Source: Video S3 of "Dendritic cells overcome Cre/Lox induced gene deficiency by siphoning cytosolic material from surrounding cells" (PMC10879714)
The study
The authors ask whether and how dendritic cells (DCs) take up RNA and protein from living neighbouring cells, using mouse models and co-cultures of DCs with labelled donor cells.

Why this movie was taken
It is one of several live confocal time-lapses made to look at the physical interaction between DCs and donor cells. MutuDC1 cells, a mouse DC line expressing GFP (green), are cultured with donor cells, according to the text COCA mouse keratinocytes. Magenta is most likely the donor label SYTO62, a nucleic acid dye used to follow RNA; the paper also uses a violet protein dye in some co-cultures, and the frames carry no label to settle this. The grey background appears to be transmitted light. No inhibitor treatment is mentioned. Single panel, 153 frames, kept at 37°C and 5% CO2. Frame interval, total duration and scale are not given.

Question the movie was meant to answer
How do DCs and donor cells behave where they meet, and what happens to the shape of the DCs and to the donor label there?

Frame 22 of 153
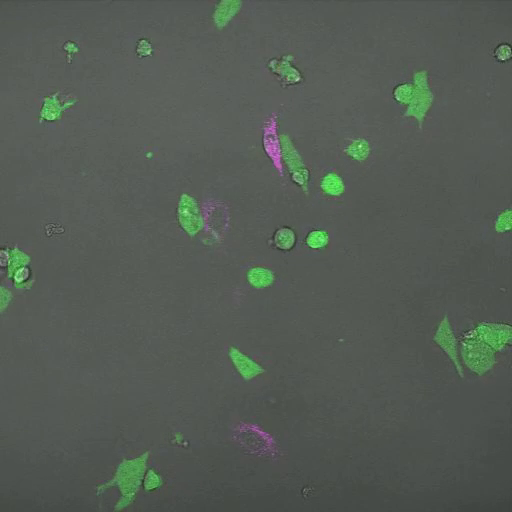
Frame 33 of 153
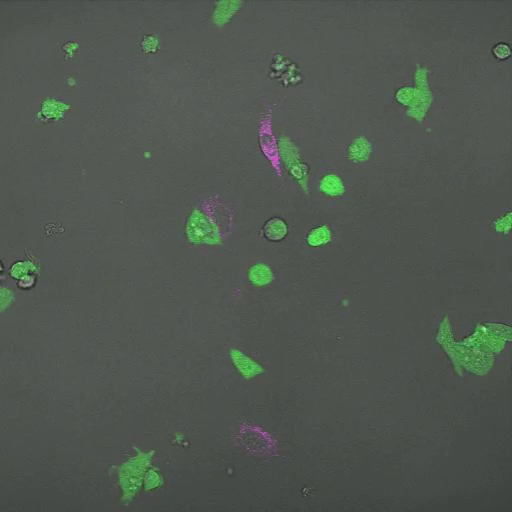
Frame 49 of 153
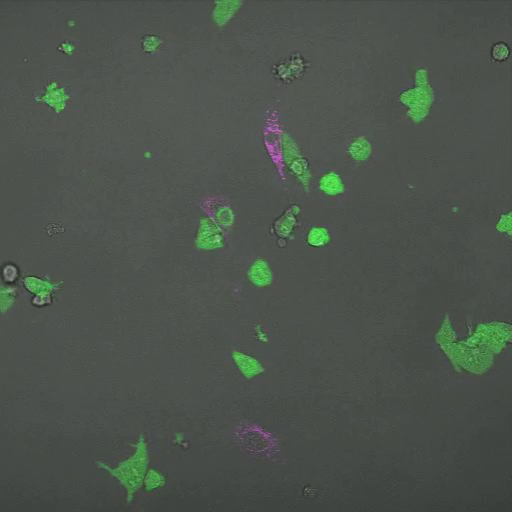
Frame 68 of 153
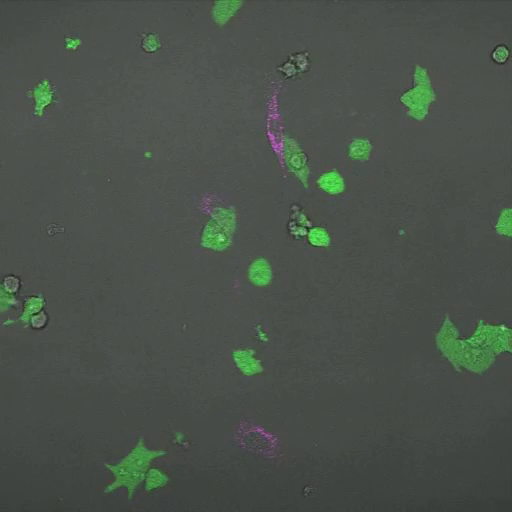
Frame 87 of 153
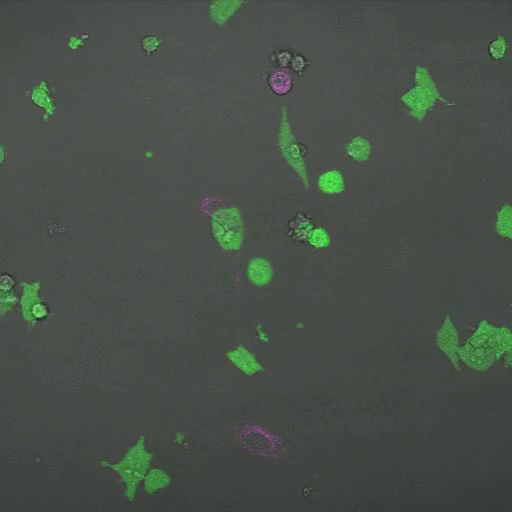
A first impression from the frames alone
A DC moves from beside a living donor onto its nuclear side, leaving the donor's label as a crescent: over, under, or partly inside?. Seen: the DC starts outside one flank of the donor. It crosses the donor's edge in steps (lobe, knob, ring-like body, merged cell) and ends as a smooth oval where the donor's unlabelled centre was, with the remaining donor label as a thin crescent on the opposite side. The donor's edge stays visible as a line. Known: a crescent of host cytoplasm beside a smooth oval guest is also seen in cell-in-cell states such as entosis or emperipolesis. Inference: burrowing beneath the donor is simplest, but partial invagination into the donor would give the same single-plane picture and would be a very large contact surface for RNA or protein transfer. No donor rim is visible around the DC's far side, which argues against full enclosure.

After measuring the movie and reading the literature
Dendritic cell moves onto neighbour's nuclear side
In two sparse movies, 3 of 8 labelled skin cells had a dendritic cell start outside them and end over the place where their nucleus was; crawling underneath is the likeliest reading, but these single-plane movies cannot prove over, under or inside.

First, what cannot be settled. Whether the dendritic cell (DC) lies over, under or partly inside its neighbour needs a z-stack with donor membrane and nuclear markers. These movies are single-plane.

What is seen is firm. A DC that begins beside a labelled keratinocyte ends where the keratinocyte's unlabelled centre was: 0% of that centre is covered at the start and 97% at the end. Between frames 32 and 70 green outside the donor edge roughly halves while green on the nuclear side rises to match it, with the total nearly unchanged. One cell is crossing an edge. A lobe goes first, then a ring-like body that looks detached in this plane, then the two merge. The donor's label is left as a crescent.

It repeats, but not always. In the two sparse movies it happens at 3 of 8 donors, or 3 of the 6 that a DC touched: 1 of 3 here and 2 of 5 in Video S2. The other three touched donors had brief overlap or contact only. Video S1 is too crowded to score, and the frames viewed of Videos S4 and S5 show none.

Crawling between donor and glass is the best reading, about 65%. In 3 of 3 events donor label falls at the pixels the DC covers, more than in uncovered donor cytoplasm. A DC resting on top should not do that. In both S2 events the outside part is round and dark-rimmed and the settled part flat, the sequence known for T cells moving beneath endothelium.

Several results cut the other way. This DC shows no rim change, and isolated flat DCs overlap the round ones in rim darkness. In S2 the green total doubles at one donor and dips by half at the other, so much of the cell is out of plane and a second cell is less firmly excluded there. Late in this movie uncovered donor label halves too, so donor retreat contributes. The label drop would also fit invagination, and one S2 donor has label nearly all round its DC. Full enclosure is shown in none of the three.

The paper prints this pair in Fig S3C as a ring structure 'resulting in RNA containing vesicles'. Relocation is not described in the passages read. If the crawling reading is right, the ring is a section of the advancing lobe, and label inside a DC outline in one plane can be overlapping donor. That inference rests on one ring event and says nothing against the paper's flow cytometry. RNA transfer at this contact was not tested. This is a new example of a known behaviour.

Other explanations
On top of the donor, about 15%. For: DCs land from above in such cultures, and plane height is unknown. Against: label at covered pixels drops in 3 of 3 events, which a DC above an undisturbed donor should not cause.
Partial or full invagination, about 12%. For: S2 top shows label nearly all round the DC and its green first appears detached in-plane from the outside body; the label drop fits. Against: in the main movie 57% of the final DC lies outside the original footprint and no far rim is seen; no vacuole halo as described for immune cell-in-cell, though resolution may hide it. Full enclosure: 0 of 3 shown.
Side-by-side pushing with donor retreat, about 8% as sole cause in the main movie. For: the donor's label retreats and late uncovered label halves. Against: green lies on both sides of the donor edge line for over 30 frames, and S2 DCs end within the donor outline.
Second DC: unlikely in the main movie (outside falls as inside rises at near-constant total). It is less firmly excluded in S2, where the in-plane total is not constant.
Bleaching: does not explain localised loss. GFP entering the donor nucleus: unlikely, since the outside body disappears.

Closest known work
PMC10879714 (source, opened): same pair in Fig S3C, read as ring and vesicle formation; relocation and the S2 repeats not described.
PMC5810271 (opened passages), nearest behaviour: T cells put protrusions under endothelium, then crawl beneath it, flattened, larger in area and without dark DIC shadow, proven by IRM. Here: DCs, isolated keratinocytes, position unproven.
PMC3487834 (opened passages): leukaemic B cells migrate beneath stroma (pseudoemperipolesis); endpoint count, not DCs.
PMC3824662 (opened passages): immune cells inside tumour cells with vacuoles; internalisation not shown here.
PMC11294460 (abstract only): DCs transmigrate lymphatic endothelium at multicellular junctions.
Left as new: DCs settling at the nuclear area of single keratinocytes in 3 of 8 donors, and the link to the published ring.

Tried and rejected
Second DC. Bleaching and frame repeats. Debris drift test failed and is not used. Automatic ring fit fails outside frames 49 and 53. Dark rim is uninformative in the main movie and non-specific across isolated S2 DCs. Outline-fill score per donor misreads the main entered donor (0.00 to 0.48) because its outline collapses to a crescent; checks are used for that donor. The magenta streak below the DC begins as a separate spot, so it is not counted as a donor rim. Video S1 unscorable. Literature searches found no direct match for DCs beneath or inside keratinocytes.

